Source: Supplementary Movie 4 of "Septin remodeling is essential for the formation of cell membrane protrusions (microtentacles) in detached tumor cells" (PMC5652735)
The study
The authors detach cultured human cancer cells from their substrate and ask what septins (GTP-binding cytoskeletal proteins) and their regulators, the GTPase Cdc42 and its effectors the Borg proteins, do in detached cells, which can form long membrane protrusions called microtentacles.

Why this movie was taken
It follows a septin and a Borg protein together in the same living cells during detachment. Hs578t human breast cancer cells were transfected with SEPT7-tomato and Borg1-GFP and imaged on a spinning disk confocal microscope. According to the matching figure legend, detachment was brought about by adding 10 mM EDTA, which binds calcium; the exact moment of addition is not stated. Top left: SEPT7-tomato, grey. Top right: Borg1-GFP, grey, with the clock. Bottom left: merge, SEPT7 red and Borg1 green, overlap yellow. Bottom right is empty. The clock runs from 00:00 to 28:17, apparently minutes:seconds, over 59 frames (about 29 s apart). No scale bar is visible in the frames seen.

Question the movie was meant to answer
Where are SEPT7 and Borg1 in the cell before, during and after detachment, and how do their distributions compare?

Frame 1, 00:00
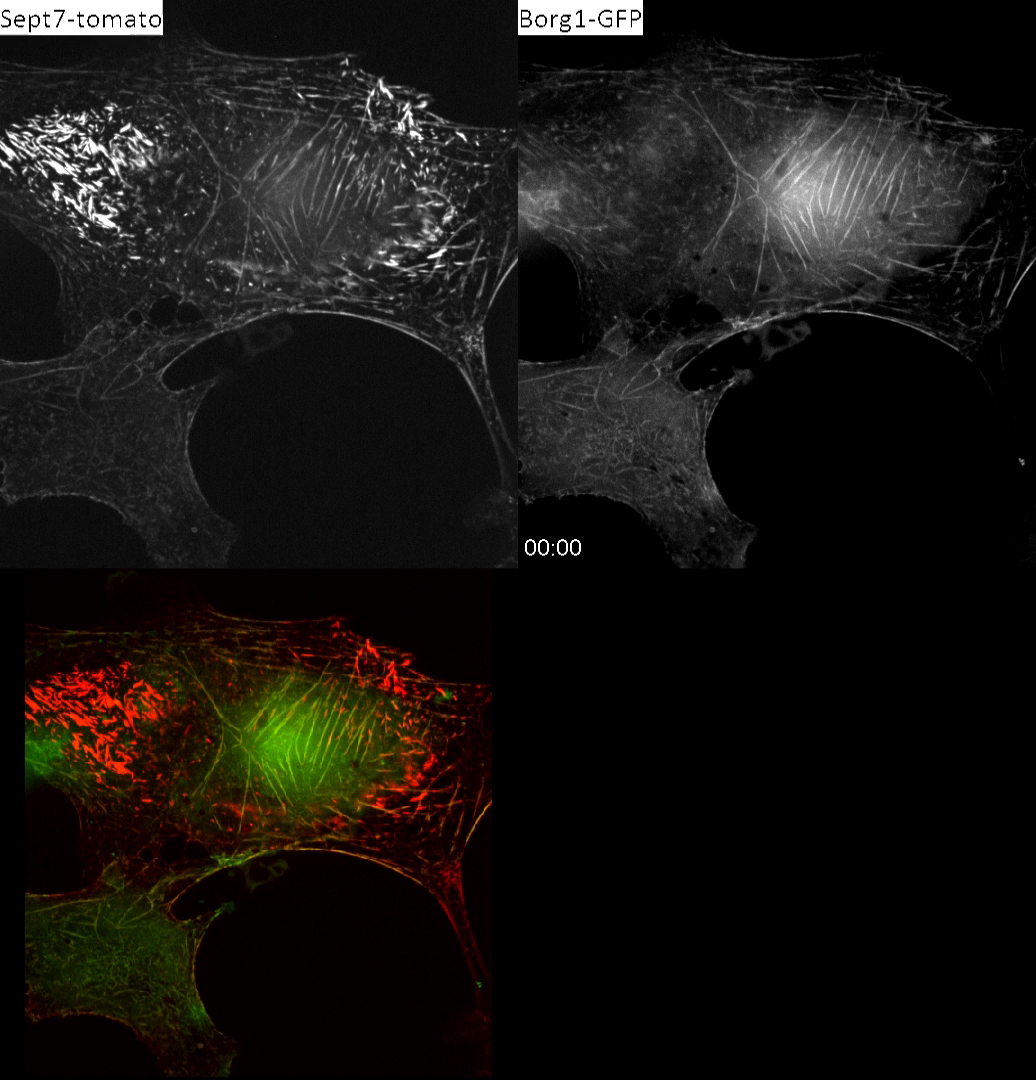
These Hs578t cells are still spread and attached, with SEPT7 and Borg1 sharing many of the same filaments. Septins join into hetero-oligomers that polymerise end to end, and in other adherent cells they lie along actin stress fibres and under the plasma membrane. Borg proteins bind septins and promote their assembly, while active Cdc42 binds Borgs and can loosen that link. Spread cells keep stress fibres under tension by anchoring them through integrins, which need divalent cations. EDTA removes these cations, so the experiment asks where the septin–Borg pair goes when anchorage and tension are lost.

The cells have broad bodies and taut, concave free edges, as expected of cells pulling between adhesions. In the upper cells both proteins mark long straight fibres, some converging on a node, and the arcs along the edges; these are probably stress fibres, though actin is unlabelled. The lower cell carries fainter, short, curved filaments. The match is incomplete: SEPT7 also packs into thick, short rods with comparatively little Borg1, perhaps septin bundles favoured by overexpression, while Borg1 has a larger diffuse pool, probably cytosolic. Expression differs between cells, so the merge reflects relative level as well as binding. Nothing yet suggests detachment has begun.

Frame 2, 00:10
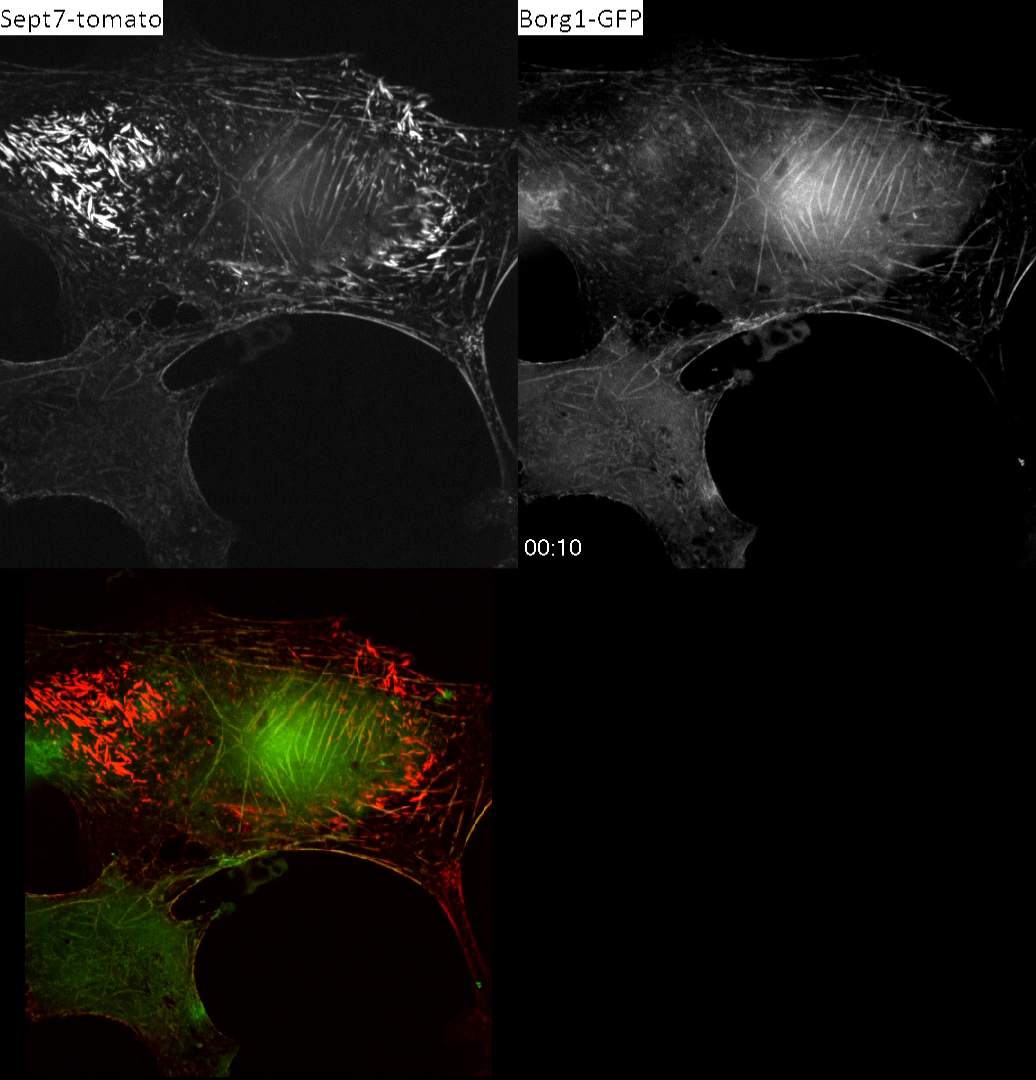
The cells remain anchored and under tension: over these ten seconds their concave edges hold their curvature, and neither cell retracts, rounds or puts out new protrusions. SEPT7 and Borg1 stay together on the same straight fibres and the node where they converge, while the SEPT7-rich rods keep their places. That persistence fits filaments tied into a stable, probably actin-based scaffold, although ten seconds is too short to measure their turnover.

The one difference is in the lower cell, where the fine, curved Borg1 filaments stand out less against the diffuse pool and small dark gaps are clearer, probably vesicles or other organelles that exclude cytosolic Borg1. Similar gaps sharpen near the node in the upper cell. A slightly higher focal plane would explain both, so this is not yet evidence that Borg1 is leaving septin filaments. If EDTA is already present, its effect has not reached cell shape.

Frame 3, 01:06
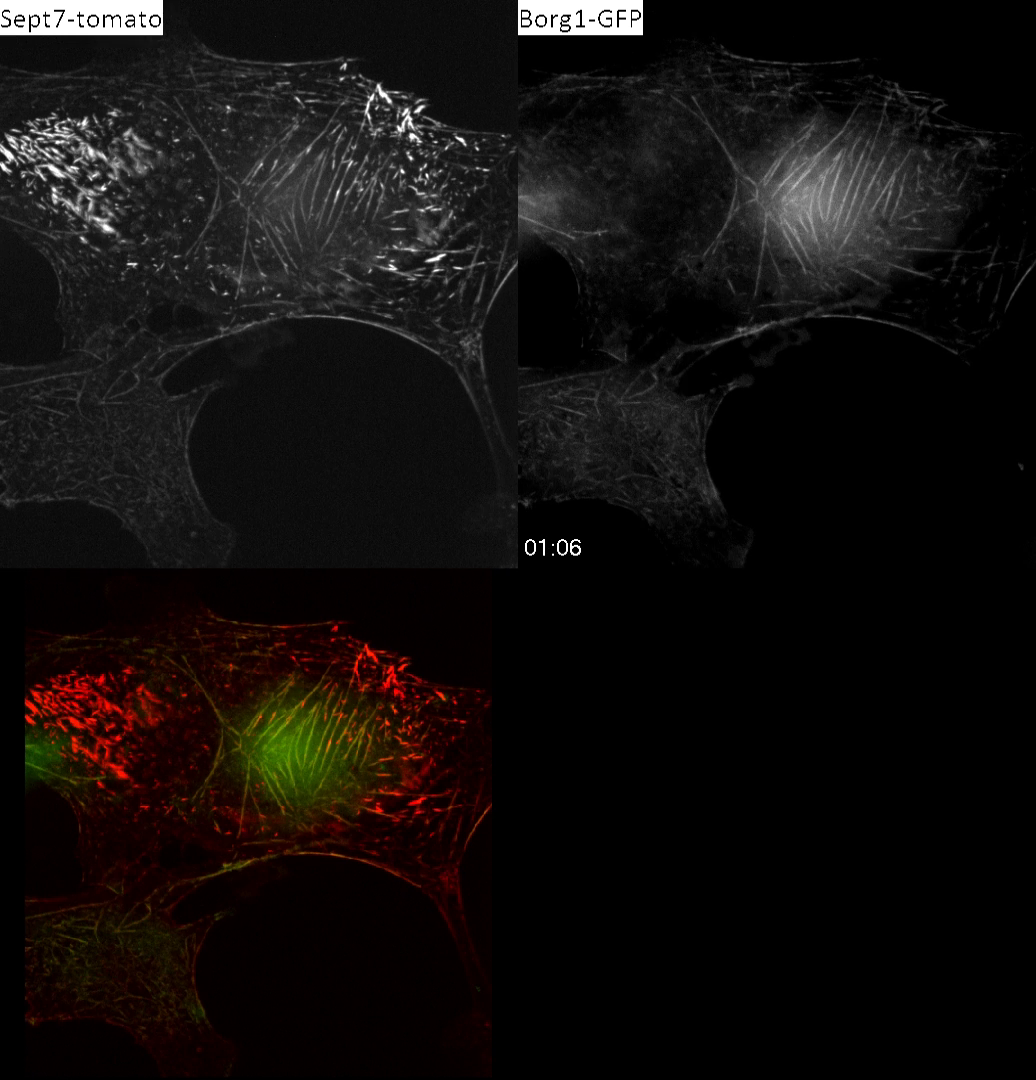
Both cells are still anchored and under tension about a minute in, but this is probably when their medium was changed. Recording pauses for 56 s and resumes with the whole field displaced slightly and refocused, as adding EDTA could do; the addition itself is not shown. The concave edges keep nearly the same curvature, and the node and its radiating fibres hold their arrangement, with no rounding or new protrusions. SEPT7 and Borg1 remain together on these fibres, so the shared scaffold has survived the disturbance.

The clearest change is that diffuse Borg1 falls to about half in the lower cell and further in parts of the upper cell, leaving the filaments standing out. If Borg1 were leaving septins, its cytosolic pool should instead rise as the fibres fade. More likely the optical section now lies closer to the basal cortex: short, curved filaments marked by both proteins reappear in the lower cell, its dark gaps fade, and part of the SEPT7-rich rod patch blurs. This supports the earlier focus explanation; bleaching may contribute. Neither loss of adhesion nor separation of Borg1 from SEPT7 is evident yet.

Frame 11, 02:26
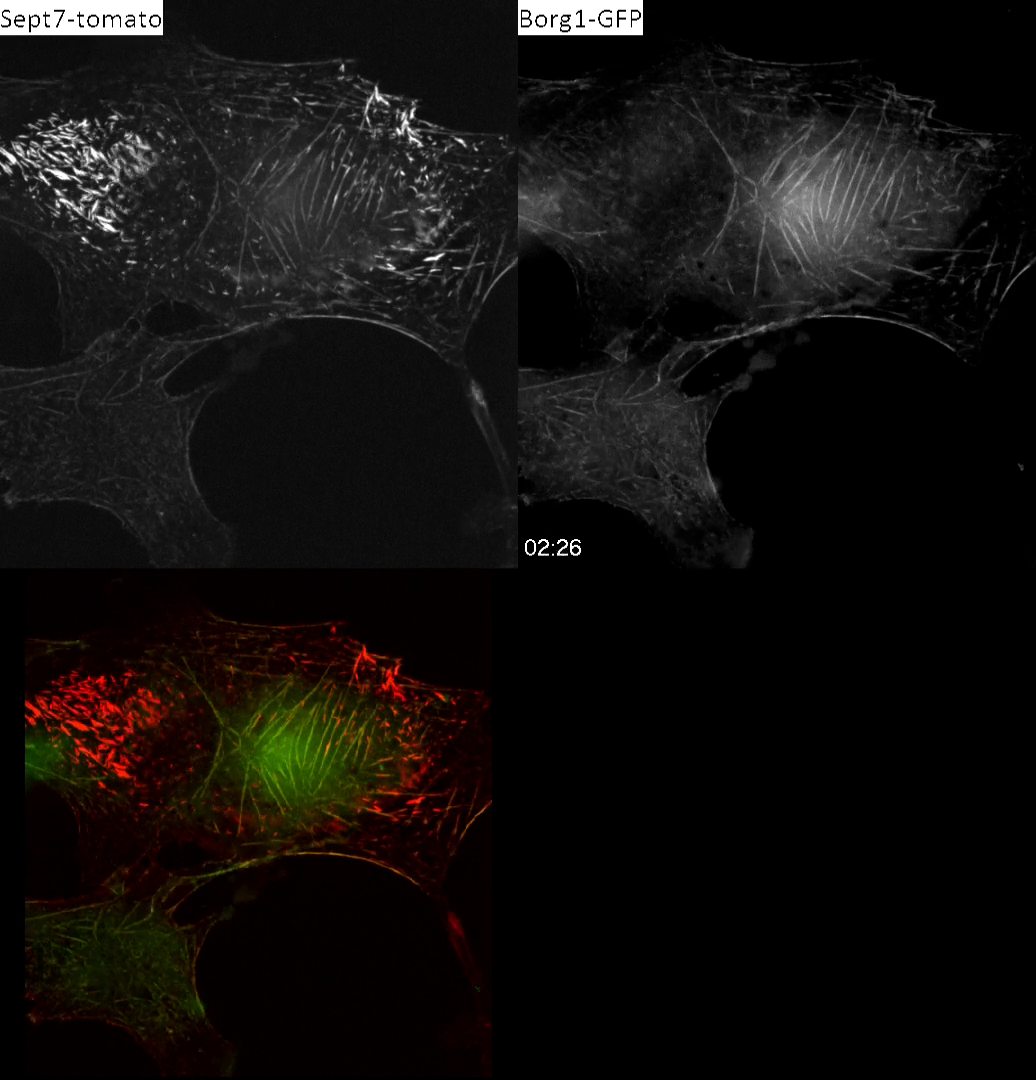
The first anchorage has given way: a slender SEPT7-rich process joined to the corner of the upper cell thins at its base and pulls away, after holding for most of this interval. Its broad, triangular junction narrows around 01:56. By 02:06 its SEPT7 has gathered into a compact swelling that slides down the process toward a neighbour, trailing a fine strand. This looks like elastic and actomyosin-driven recoil once the contact fails. EDTA could weaken calcium-dependent cadherin contacts as well as integrin adhesion, though spontaneous retraction is possible. Borg1 is barely detectable here, so SEPT7 can concentrate without comparable Borg1, unless that cell simply expresses little Borg1-GFP.

A faint, perforated Borg1-containing sheet just outside the arc's edge also breaks up into rounder lobes with little SEPT7; these are probably retracting membrane or bleb-like.

Elsewhere the cells stay anchored: arcs, node and shared fibres hold their arrangement. Diffuse Borg1 rises and falls from frame to frame and partly recovers in the lower cell. Bleaching cannot do that, so focus explains much of the earlier fall, and the fibres have not dissolved.

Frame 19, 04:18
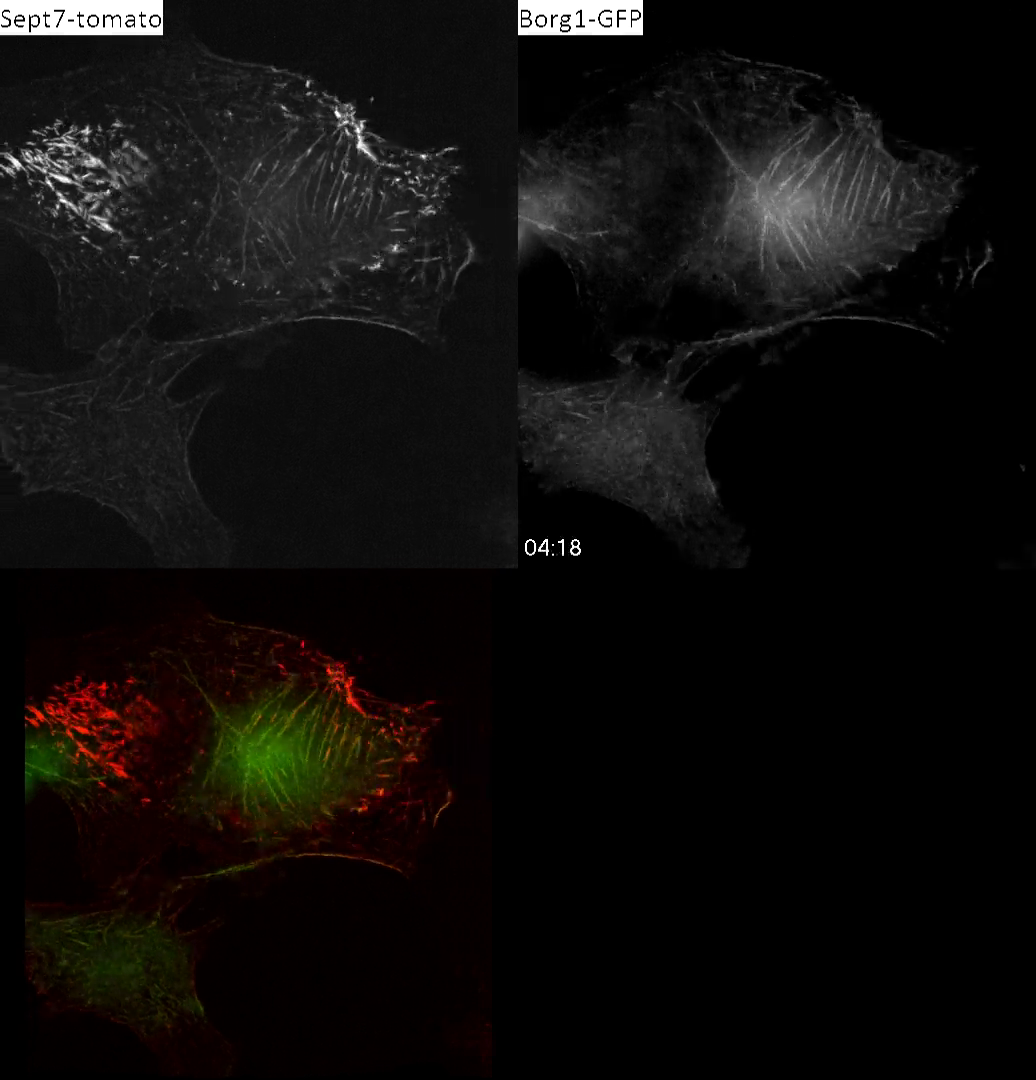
The upper cell is now losing its grip on the side where the slender process had let go. The upper half of its far margin starts to draw in at about 02:56, while the lower half still runs out of view at 03:06. By 03:47 the whole margin has moved inward, and by 04:18 it is farther in, leaving a scalloped outline with pointed corners. Those corners are probably adhesions that still hold while the membrane between them recoils under actomyosin tension. Patchy adhesion failure as EDTA removes divalent cations would explain this; in HeLa cells, rounding in EDTA likewise needs the myosin activator ROCK (PMC10165398). The detached process has withdrawn from view.

SEPT7 rods near this margin crowd into a denser cluster, most likely swept in with the shrinking cortex, since the gathering follows the retraction; new assembly cannot be excluded. Borg1 remains comparatively sparse there, whereas both proteins share the curved strip at the retracting corner.

The central fibres keep both markers, although some now bow slightly, as if tension is falling. The shared scaffold therefore outlasts local loss of anchorage. The lower cell is still broadly spread, but by 04:18 its outer margin has begun to draw in, so detachment is uneven.

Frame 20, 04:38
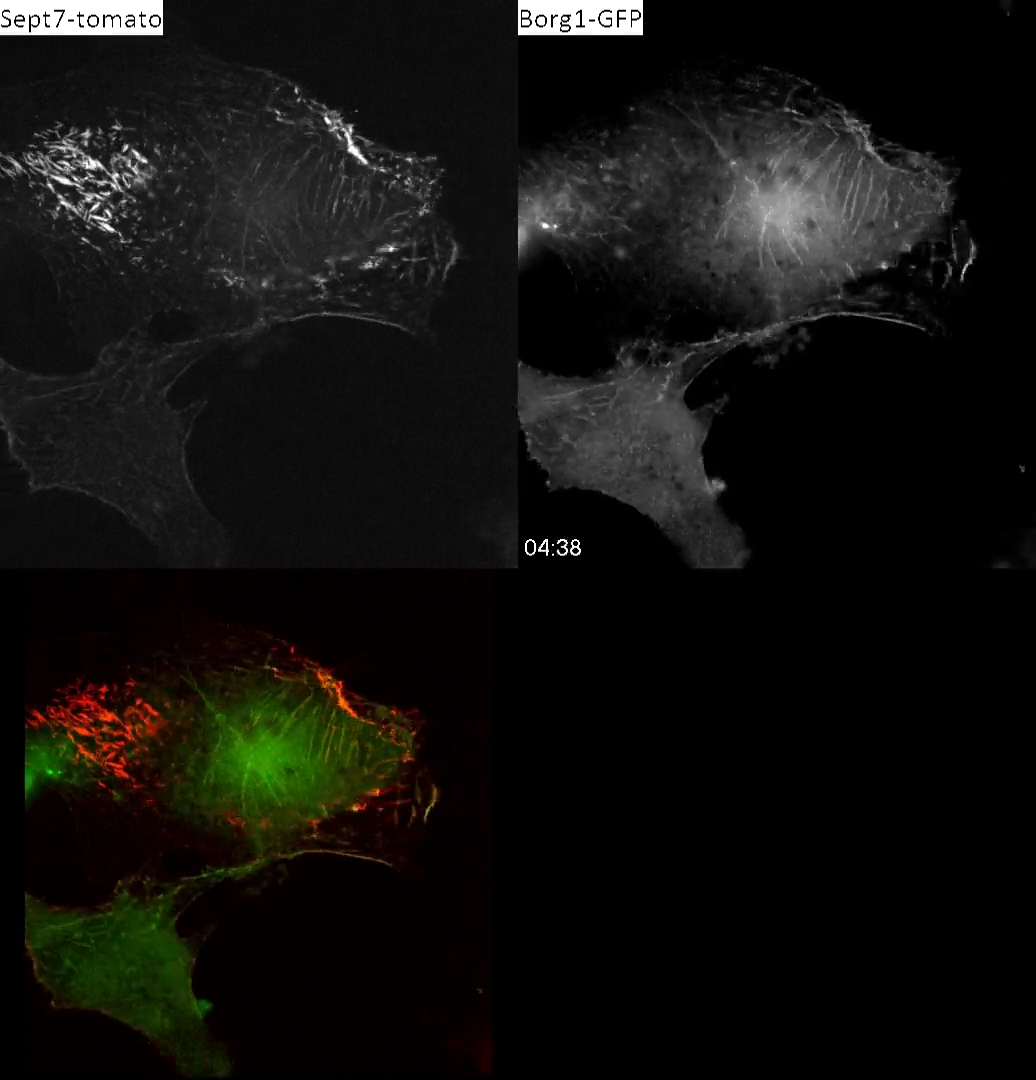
Both cells are now contracting as their grip fails. In 20 seconds the upper cell's far margin and the curved strip at its corner move farther inward, and SEPT7 packs into a tighter cortical band along the upper edge. Borg1 joins part of this band, so both proteins travel with the retracting cortex. The lower cell's outer margin is now clearly drawn in and edged with short spikes, probably points of adhesion still holding. The fibres around the upper cell's node look shorter and some are kinked or bowed, as expected when a contractile cable loses its anchored end.

Diffuse Borg1 rises in both cells as these fibres weaken, the pattern expected if Borg1 were leaving them. But SEPT7 fades on the same fibres too, and dark organelle-sized gaps reappear, so a section through deeper cytoplasm, perhaps because the cells are thickening, is more likely; some joint disassembly remains possible.

A small rounded Borg1-containing bulge on the lower cell's concave edge, with little SEPT7, is now bright, and lobes beside the arc are more distinct. These are probably blebs, formed where pressure lifts membrane from weakened cortex.

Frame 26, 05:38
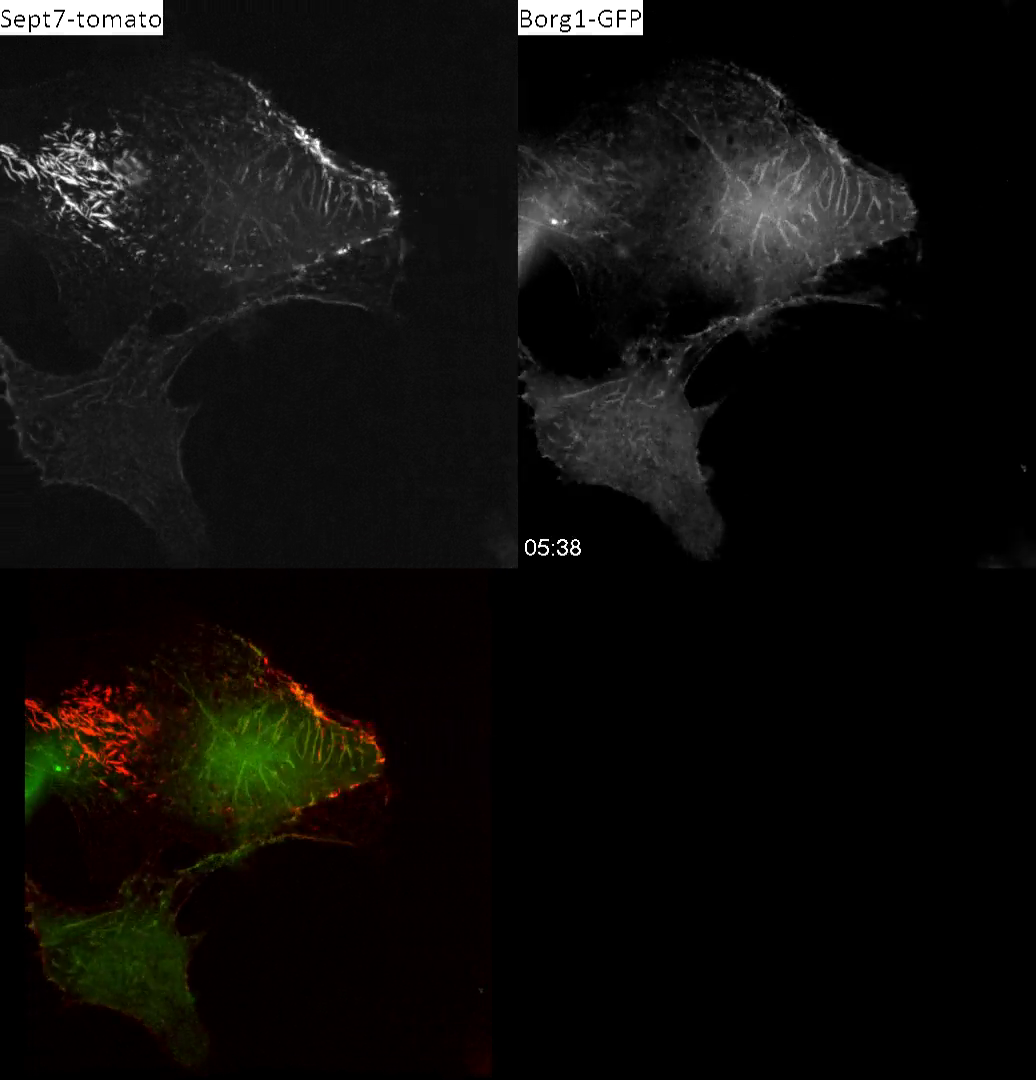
The upper cell is contracting into a blunt beak as its far margin keeps drawing inward, and the lower cell goes on retracting more slowly. Behind the upper cell's margin, fibres carrying both SEPT7 and Borg1 bend into curved ribs, and those near the node look short and kinked. They are probably going slack as the cell shortens faster than they disassemble. Because they stand out clearly again, the joint disassembly considered earlier is now less likely.

SEPT7 gathers into a nearly continuous line along both sides of the beak, with weaker Borg1, consistent with cortex being compacted during recoil. The curved strip beyond the corner dims in both channels, strongly by 05:18, through disassembly or by lifting out of focus. The arc's free end shortens too.

In the lower cell, the outer margin and lower process pull in further, while short curved filaments containing both proteins persist. Its bulge dims but stays at the same place on the edge, so it has not been resorbed and may simply lie partly out of focus. No microtentacles are evident yet.

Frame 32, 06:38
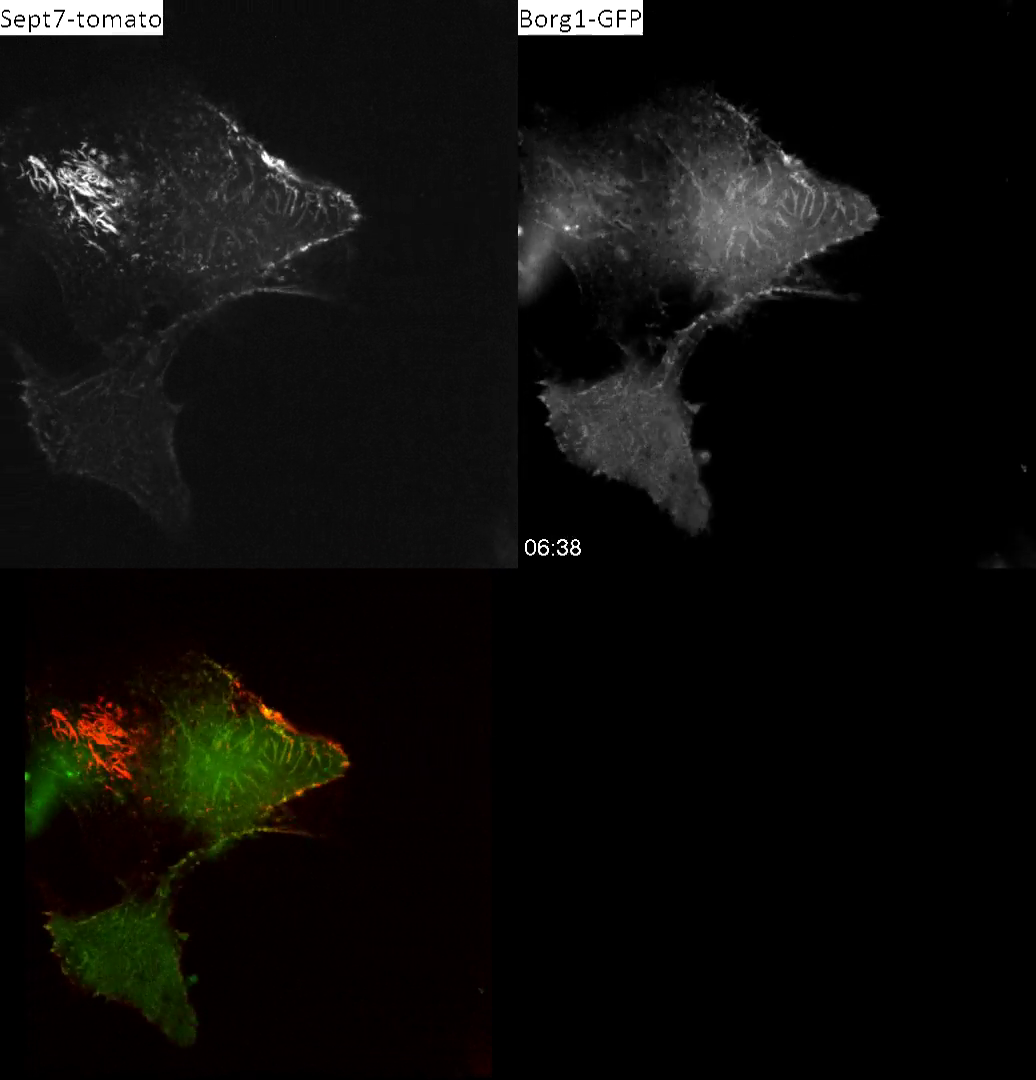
The lower cell's detachment is well advanced. Its outer margin draws inward, leaving short Borg1-containing spikes that are probably retraction fibres at adhesions still holding, and its lower process shortens and narrows. A long filament carrying both proteins along its upper side fades into short pieces around 05:58–06:08. Lost tension may let it buckle or fragment, though it could also be leaving the focal plane. The surviving filaments are short and curved, with no clear sign that Borg1 leaves before SEPT7.

The upper cell's beak retracts steadily, its ribs still double-labelled and SEPT7 still concentrated along its sides. The SEPT7-rich rods crowd into a smaller patch without gaining comparable Borg1, which fits compaction of an existing pool. The bridge between the cells thins into a beaded strand as its side membranes withdraw.

The bulge on the lower cell's free edge, present throughout, rounds up and brightens in Borg1, still with little SEPT7, and stands out as the margin draws back behind it. It is probably a bleb whose membrane has cytosolic Borg1 beneath it but little septin cortex. Long microtentacles are still not evident.

